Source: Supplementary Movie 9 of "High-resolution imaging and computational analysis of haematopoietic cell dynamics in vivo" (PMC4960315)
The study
The authors film blood-forming cells by confocal microscopy in the skull (calvarial) bone marrow of living, anaesthetised mice, and use MATLAB software to track single cells and measure their distance to blood vessels and to the bone surface (endosteum).

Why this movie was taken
It illustrates the automated tracking of one cell. GFP-expressing cells (green; the caption says "LinGFP+", apparently lineage-negative, progenitor-enriched marrow cells) were transplanted into a recipient mouse, by the general method a dsRed mouse imaged within 12 h. There is one panel. The red lines outline the vascular regions and the grey lines the endosteal regions; these were annotated by hand and are not live fluorescence. The software corrects sideways drift between images. Scans in the study took about 5 or 10 s each; the interval, total duration and scale for this movie are not given, and no clock or scale bar is visible in the frames supplied.

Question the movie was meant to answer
Where is the cell relative to the vascular and endosteal regions over time, and does its position change?

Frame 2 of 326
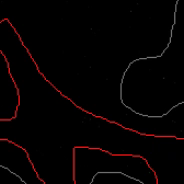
Calvarial bone marrow is a soft blood-forming tissue packed between bone surfaces and threaded by blood vessels, many of them wide, thin-walled sinusoids. Here the vascular outlines probably mark a branching vessel: the channel between them splits around islands of marrow, two of which contain an endosteal contour where the tissue meets bone. On that reading, a strip of marrow separates the long vessel wall from the rounded bone surface, and it narrows where the bone bulges toward the vessel.

From other work, transplanted progenitors reach marrow through the blood, slow on endothelium using selectins and VLA-4 binding to VCAM-1, then cross the wall, guided largely by CXCL12 acting on CXCR4. Inside, endothelial and perivascular cells supply CXCL12 and stem cell factor, while bone-lining cells add further signals, so a cell's distance from each surface hints at which cues it may receive. The experiment tests whether one GFP-expressing donor cell holds its position or travels between these regions.

At present no donor cell is recognisable in this optical section; the faint scattered specks are too small and weak to be a cell and are probably detector noise. The cell may be above or below the focal plane, or may not yet have arrived.

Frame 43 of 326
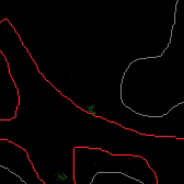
Two GFP-expressing donor cells have now come into view, each beside or within the putative vessel. The first enters from the border of the imaged field, in the channel between the two lower marrow islands: its leading edge appears there and moves in by about a cell diameter, then the body slows and creeps only about a third of a diameter while it brightens. A cell carried freely by blood would be gone between scans, so it is probably crawling while held on endothelium, or lies in marrow above or below the vessel.

The second becomes clear only at the end, against the long vessel wall on its marrow side and still well short of the bone. I would revise my earlier reading of the specks as just noise: they recur on the vessel side of this same stretch of wall, far more than along the rest of it, until the signal switches to the marrow side and the cell brightens there. The lower cell hardly moves during that switch, so sideways drift does not explain it. The order would fit a cell crossing the endothelium, but it could equally be rising into focus beside a hand-drawn boundary. Brightening by itself more likely reflects depth than new GFP synthesis.

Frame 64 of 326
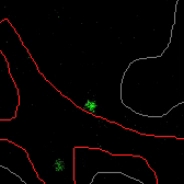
The two donor cells now behave differently: one crawls while the other stays beside the vessel wall. The cell between the lower marrow islands picks up again and advances by about its own diameter toward the vessel junction, in small steps. Progress this slow and steady fits active, actin-driven crawling rather than being carried by flow. If it is inside the vessel, integrins probably hold it on endothelium as it moves, but a cell in marrow above or below the vessel could look the same.

The wall-side cell grows much brighter and more compact, probably because more of its body enters the focal plane. It stays on the marrow side and shifts only slightly from the wall, in the same direction as the other cell, so residual tissue drift could explain that small part but not the larger advance. It makes no clear journey toward bone, and no crossing is seen here, leaving its route of entry unresolved.

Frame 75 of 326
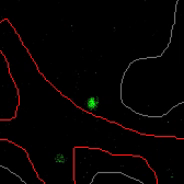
The wall-side cell now seems to be loosening its close association with the vessel. Its body, which reached the vascular outline before, ends with a narrow gap of marrow behind it, after a gradual shift of about a quarter of its diameter. Its outline also changes from scan to scan, as expected of a cell working its actin cortex, though noise in so small a cell could look similar. It remains much closer to vessel than to bone, so it is still probably exposed mainly to perivascular cues.

The cell between the lower islands keeps creeping toward the junction, covering roughly half its diameter. Both cells move the same way, so drift could explain much of the wall cell's small shift, but the lower cell travels about twice as far, which supports real migration. It also dims while its neighbour stays bright, arguing against a general signal loss; it is probably moving out of the focal plane as it crawls.

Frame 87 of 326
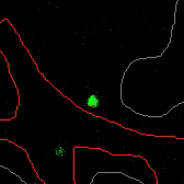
The lower donor cell keeps crawling while the wall-side cell mostly holds its place, which now makes the case for active migration stronger. The lower cell advances about two-thirds of its diameter toward the vessel junction, mostly early on, then slows. During that faster phase the wall-side cell barely moves, so tissue drift cannot explain the journey. Slowing may mean stronger adhesion or a pause between rounds of actin-driven protrusion, although movement in depth would not show here. The cell stays dim but does not fade further, so my suggestion that it was leaving the focal plane is not borne out.

The wall-side cell shifts slightly off the vessel only near the end, as its GFP signal becomes brighter and more compact. That change is too quick for new GFP synthesis, so more of the cell body probably lies in focus, which could also account for part of the shift. It remains perivascular, closer to vessel than bone.

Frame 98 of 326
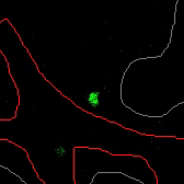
The two donor cells have swapped behaviour: the lower cell has paused, while the wall-side cell reshapes and may be starting to polarise. The wall-side cell changes from compact to longer and uneven in outline. Its far side extends into the marrow by about a quarter of its diameter, while the side facing the vessel barely moves. A small corner on the far side, toward the bone, appears, is lost and then returns. This would fit actin-driven protrusions that probe and retract before the rear lets go, although noise could mimic so small a feature. The lower cell hardly shifts, so tissue drift does not readily explain the extension.

The wall-side cell's GFP also becomes dimmer and patchier, reversing its recent brightening. That supports a change in the slice of cell in focus, so some of the apparent extension could come from tilting or movement in depth. It remains perivascular, with no real journey toward bone yet.

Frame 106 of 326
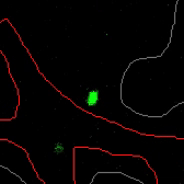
The wall-side donor cell is remodelling without migrating. It first rounds up and draws in a faint skirt on its lower flank, then lengthens again into a smooth body whose long axis tilts away from the vessel. The corner I described as appearing and vanishing now persists as part of the cell's far end, so it was probably not just noise. This would fit actin-driven repolarisation, but the rear does not advance and the gap to the vessel is essentially unchanged, so shape alone does not show departure toward bone. Its GFP recovers strongly and evenly, again too fast for new synthesis, so refocusing or rotation may explain part of the new outline.

The lower cell ends its pause late in the interval and shifts about a third of its diameter toward the junction. The wall-side cell drifts the same way by roughly half as much, so only the difference is good evidence of renewed crawling. The lower cell stays dim, so the recovery in GFP is not a field-wide change.

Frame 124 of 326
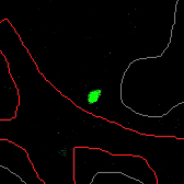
The wall-side donor cell now appears to extend a leading protrusion into the marrow. It first draws in its tapered vessel-facing end and becomes a smooth oval; then a thin spike emerges at its far upper end, on the bone-facing side, and broadens into a blunt point that persists. That order would fit rear contraction by myosin followed by actin-driven extension of a new front. The front gains about a quarter of a cell diameter and the rear pulls slightly farther from the vessel, so the body has begun a small displacement, not only a change of shape. It remains closer to vessel than bone, and whether it follows a cue such as CXCL12 cannot be judged.

The lower cell turns from its path toward the junction, shifting about half a diameter sideways and back toward the neighbouring island. Since the two cells move in different directions, shared drift cannot explain both. Its GFP fades almost to noise while its neighbour stays bright, which revives my earlier idea that it is leaving the focal plane.

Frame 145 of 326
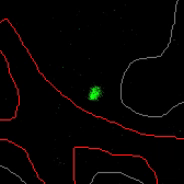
The wall-side donor cell edges farther from the vessel but loses the front it seemed to have built. Its rear draws in first and its far side then advances, so the body gains about a quarter of a diameter before largely stalling. This fits myosin-driven rear retraction as the cell creeps through marrow. The blunt point I took for a persistent leading protrusion dissolves early into a rounder, ragged margin, so it was transient or has left focus. The move runs away from the vessel more than toward the bone, and the cell is still nearer the vessel.

The lower cell flickers briefly brighter, then fades into noise. The wall-side cell also dims, keeping its strongest GFP at the vessel-facing end. Because both now lose signal together, a depth shift of the whole tissue, which sideways drift correction cannot remove, is a serious alternative to each cell moving in depth. It could also exaggerate the wall-side cell's apparent advance. The lower cell's disappearance therefore does not show death or departure through the bloodstream.

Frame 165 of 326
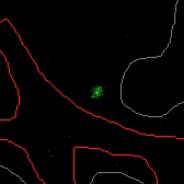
The wall-side donor cell first holds its place, then shifts about a fifth of its diameter away from the vessel as its GFP fades. The shift points more toward bone than the last one did, leaving the cell roughly midway across the strip of marrow, so "nearer the vessel" no longer describes it well. This could be another short crawling step after a pause. However, the vessel-facing end, until now its brightest part, loses its lead as the signal thins, and a changing slice through a tilted or sinking cell could mimic part of the move.

GFP is a stable protein, so loss this quick, after earlier recoveries, more likely reflects a change in depth than degradation; bleaching may contribute. The smaller, patchier cell is not evidence of death. The lower cell is represented at most by a few faint specks, so it can no longer tell us whether the whole tissue is moving in depth.

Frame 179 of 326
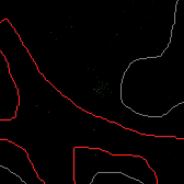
The wall-side donor cell is probably slipping out of the optical section, so its GFP falls to a scatter of specks. The signal thins gradually at first and then drops sharply at the end. Death with membrane rupture could also release GFP, but no blebbing or fragmentation precedes the loss, and the cell's earlier recoveries favour a change in depth, whether it crawls out of the plane or the tissue moves. In another recording from this study a donor cell also fades as the surrounding marrow goes out of focus, so tissue or focus drift is a realistic cause.

Before fading, the cell shifts about a fifth of its diameter toward bone, continuing its previous direction, and a faint fringe keeps reappearing on that side. This might be a thin actin-driven protrusion, although it is close to noise. The final specks leave it slightly nearer bone than vessel, but so sparse a remnant may represent only one edge of the cell. The unchanged direction supports slow crawling, while arrival at the endosteum remains unshown.

A few specks briefly return near the lower cell's last position, too faint to establish that it remains there.

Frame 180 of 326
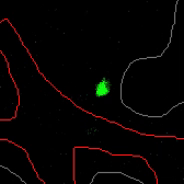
The wall-side donor cell is intact and now lies closer to bone than to vessel. Its strong GFP returns in a single frame, far too fast for new synthesis, so the optical section has probably been brought back to the cell's depth. In another recording from this study, a faded donor cell reappears brightly in one frame just as the clock jumps by about 20 minutes and the whole marrow comes back into focus. A similar pause for refocusing is likely here, though without a clock it is a guess, and the time between these two frames may be longer than between others. A compact body argues against the rupture I considered.

The full cell is centred close to the last specks, so I was too cautious in suggesting they might be only one edge; the shift toward bone looks more credible. About one cell diameter or slightly less now separates it from bone, and more from vessel, so it has not reached the endosteum. Its tapered, fringed end points along the marrow strip rather than straight at bone, and could be a protrusion or a trailing end.

A faint cluster also appears in the putative vessel channel, about three cell diameters from where the lower cell was lost. This may be the lower cell farther along its path, or a different cell; simultaneous return of both signals favours a field-wide depth change.

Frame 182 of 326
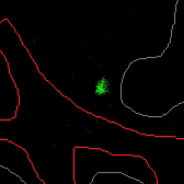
The wall-side donor cell stays nearly put and keeps its tapered shape, so its place in the marrow nearer bone than vessel is holding up. Over these three scans its GFP falls by almost half, from solid to grainy, while its outline shrinks by about a fifth and its centre moves by about a tenth of its diameter. The tapered end persists throughout, which suggests a real polarised shape, but without clear movement it cannot be called a front or a rear. A thin spike toward bone looks different in each scan and is too close to noise to count as a protrusion.

The tapered and bone-facing parts dim first, while the broad base holds its GFP longest, probably because those parts are thinner or lie at another depth. The faint cluster in the putative vessel is nearly lost by the second scan. That supports a shared shift in depth, or a change in detection, rather than GFP loss from either cell, and the cluster's identity remains unknown.

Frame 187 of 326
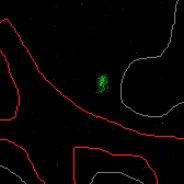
The wall-side donor cell moves off along the marrow strip, and the tapered end now looks more like its front than its rear. At first the GFP is still concentrated in the broad base. It then spreads into an even column, and finally the formerly narrow end is wide and brightest while the base is thin and ragged. This would fit a crawling cell in which actin extends the front and myosin-driven contraction moves the cell body into it.

The signal's centre moves by about a third of the cell's length, while the front advances by about a quarter and the rear by less, so the cell lengthens slightly as it travels and also shifts its bulk forward. The shift in each scan is several times larger than while it lay beside the vessel. The direction is along the bone and away from the vessel, leaving the gap to bone almost unchanged. A tilted cell changing depth could reverse the brightness the same way. The faint cluster in the putative vessel is gone, so no second cell remains to test for tissue movement.

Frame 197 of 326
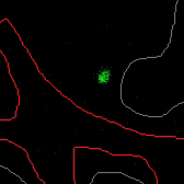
The wall-side donor cell now completes the step that its shift in bulk suggested: it pulls in its rear and becomes a compact body farther along the marrow strip. At first it stays a long column while its front edges forward slightly. The thin, ragged base is then drawn up over several scans, by about half the cell's earlier length, while the front gains only about a quarter. This order fits amoeboid crawling, in which myosin contracts the rear after actin has extended the front, and it strengthens the case that the once-tapered end leads.

The body's centre moves about half a cell width, away from the vessel but alongside the bone, leaving the gap to bone almost unchanged. GFP brightens as the cell rounds, probably from concentrated cytoplasm or better focus. A faint fringe at the leading side could be a new protrusion, though it is near noise. Drift alone cannot explain the shortening, but a tilted cell changing depth still could.

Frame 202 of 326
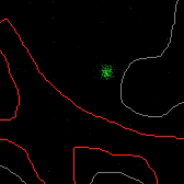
The wall-side donor cell continues crawling away from the vessel, now moving as a compact body. Over these few scans its centre moves by roughly 0.4 of its diameter, with the front and rear advancing by similar amounts. Protrusion at the front and retraction at the rear thus keep pace, as expected of steady amoeboid movement driven by actin and myosin, in contrast to the earlier sequence of stretching and then drawing up. The body now occupies much of the area where I saw only a faint leading fringe, so that fringe was probably part of the cell rather than noise.

The route still slants along the bone: distance from the vessel grows clearly, while the gap to bone narrows only slightly. The cell is therefore closer to bone but not at the endosteum.

Its GFP brightens briefly, then becomes dimmer and grainier, with the rear losing its lead. A depth change probably contributes and could blur the exact edges; without a second cell, residual tissue drift also cannot be excluded.

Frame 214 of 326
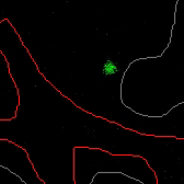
The wall-side donor cell takes a short step toward bone, then turns its growing edge back along the marrow strip. Its bone-facing side extends first, by about a third of a cell diameter, drawing the body out toward the endosteum until the gap is little more than half a diameter. That side then stalls and eases back slightly, and the opposite flank pulls in. This order fits another round of actin-driven protrusion followed by myosin-driven contraction, and it shows that the cell can shift its front sideways without leaving its general path.

In the last few scans a blunt peak grows on the side facing along the strip, away from the vessel, while the bone-facing edge makes no further gain. Overall the centre moves a little under half a diameter. The remaining gap to bone is about three-quarters of a diameter, so the cell still has not reached the endosteum.

Its GFP recovers from grainy to bright as the outline changes, so better focus may exaggerate the peak, and residual drift could add to the movement, although neither easily explains edges advancing and retracting in sequence.

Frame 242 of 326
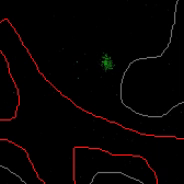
The wall-side donor cell gives up its approach to bone and commits to crawling along the marrow strip. For most of this interval it nearly pauses: a lobe juts toward the endosteum for many scans while the upper end only edges forward. The lobe is then withdrawn and the cell narrows as its front extends, the front having gained about half a diameter in all and the rear about a third. This fits competing actin protrusions, with one front winning and myosin contracting the other side. It also supports the blunt peak noted before as a real leading edge rather than a focus effect.

The bone surface curves away from this path, so the gap to bone widens from about three-quarters of a diameter to a little over one. The cell thus passes close to the endosteum without evident anchoring, while edging farther from the vessel.

Its GFP falls by about half during the same late scans in which the lobe disappears and the front extends. A changing depth could therefore exaggerate the narrowing and part of the turn; residual drift could add to the displacement.

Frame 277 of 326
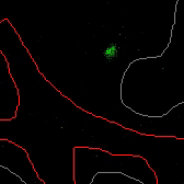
The wall-side donor cell keeps migrating in a stop-and-go manner, with two steps around a long pause. It first moves along the marrow strip by roughly two-thirds of a diameter within about ten scans, its rear drawing up more than its front advances, so the long body becomes compact. This again fits myosin-driven contraction bringing the body up to an earlier actin-built front.

The cell then stays almost in place while alternating between rounded and diagonally stretched shapes, perhaps probing its surroundings, though grainy signal makes single outlines unreliable. Late on, it advances again by about a quarter of a diameter, turning slightly along the diagonal it had stretched on, farther from the vessel and past the bone bulge.

The gap to bone widens to about one and a half diameters, mostly during the first step, so this is still passage by the endosteum, not lodgement. Its GFP recovers by the end, so the earlier dimming was not permanent loss. Without a second cell, drift could contribute to either step.

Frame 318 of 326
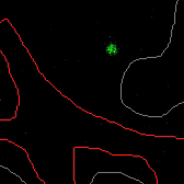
The wall-side donor cell appears to have stopped migrating and lost its elongated, polarised shape. Early on it is still stretched, briefly bent, and its centre moves about a fifth of a diameter farther along the marrow strip as its rear draws in. It then rounds up and stays in place for the rest of the interval, with no side consistently advancing. This would fit the end of a crawling step, with actin protrusion and rear contraction giving way to an even cortex. An elongated cell turned end-on to the focal plane could look similar.

Its GFP becomes stronger as it rounds, probably through better focus or a thicker body in the section. Rounding can also precede division, but nothing here shows that.

The cell has thus exchanged its place beside the vessel for one nearer bone, still more than a cell diameter from the endosteum. Whether this pause is settling in a niche or another rest cannot be told.

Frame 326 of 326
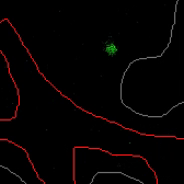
The wall-side donor cell stays at rest to the end, so the pause after rounding holds. Its centre moves by no more than about a tenth of its diameter, within the flicker between scans, and no edge steadily advances. Its GFP becomes dimmer and grainier, and a faint fringe recurs on the side facing away from the bone bulge. This could be a thin protrusion or trailing remnant, or a part of the cell lying mostly out of focus. The rounded body persists without fragmenting, so a slight change in depth explains the dimming better than death.

The movie's question gets a clear answer in the plane of the section: this cell's position changes. It began against the vessel outline and ends roughly five diameters from it, about one and a half from bone, mostly through short crawling steps separated by pauses. It passed near the endosteum but did not lodge there. Distance alone cannot show which signals guided it, and movement in depth remains unmeasured.

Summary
Calvarial marrow carries donor cells in blood, retains some through endothelial adhesion, and allows them to crawl into tissue offering perivascular and bone-derived cues. Those molecular steps are known from other work. No donor cell is recognisable at frame 2. A lower cell enters the putative vessel channel from the border of the field from about frame 9, and by frame 43 another lies against the vessel outline. The lower cell creeps toward the vessel junction, turns, and fades by about frame 130. The wall-side cell reshapes beside the vessel and creeps off it slowly, about 1.7 diameters in 135 scans. It nearly vanishes at frame 179 and returns at frame 180 close to its last position, probably after refocusing and perhaps a pause in recording. It then covers about 1.6 diameters in 25 scans, stretching and drawing up its rear as expected of amoeboid crawling. It slows near the endosteum (frames 205–235), runs past it by about frame 250, makes a last short step near frame 275, then rounds and rests through frame 326. True elapsed time and speed cannot be calculated.

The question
Yes, the wall-side cell changes position, and the movie answers this clearly within the imaged plane. At frame 98 it lies under one diameter from the vessel outline and about two from the endosteum. It is midway by about frame 170 and nearer bone by frame 180. Its closest approach, around frames 208–210, leaves a bone gap of a little over half a diameter. At frame 326 it is roughly five diameters from vessel and about one and a half from bone. The answer is only partial in three dimensions: depth, residual drift and hand-drawn boundaries limit exact distances, and no niche signal was measured.

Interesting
First, the cell passes bone without lodging at its closest point, then rests about one and a half diameters away. In mice given human progenitors, cells were still motile at 16 hours and settled on average within one to two cell diameters of the endosteum by day 4 (PMC4649139). The final distance here is similar, but the pause is far too short to call it settling. The drawn endosteum may lack strong adhesive cues, or the cell may be unresponsive. I am confident of the passage in the plane, but not its cause. Volumetric imaging with CXCL12 and osteoblast reporters, with or without CXCR4 or VLA-4 blockade, would test this.

Second, the cell alternates slow reshaping with runs several times faster per scan (frames 180–205 and 237–250), and competing protrusions precede its turn along the bone (frames 214–242). It may be sampling its surroundings before choosing a front. The first run follows the abrupt change at frame 180, so a changed scan interval could inflate it, but the cell slows and speeds up again later. My confidence is moderate, since a tilted cell changing depth could mimic some shapes. Lifeact and membrane reporters in fast, clocked z-stacks, with myosin or Rac inhibition, would separate these explanations.

Third, faint signal recurs on the vessel side (frames 2–34), far above other stretches of wall, before the cell brightens on the marrow side, while the other cell hardly moves. This could be transendothelial crossing, but a change in depth beside a hand-drawn line could look the same, so my confidence is low. Labelled endothelium and a blood tracer, imaged in depth from injection onward, would show whether either cell is inside the vessel or crosses its wall.

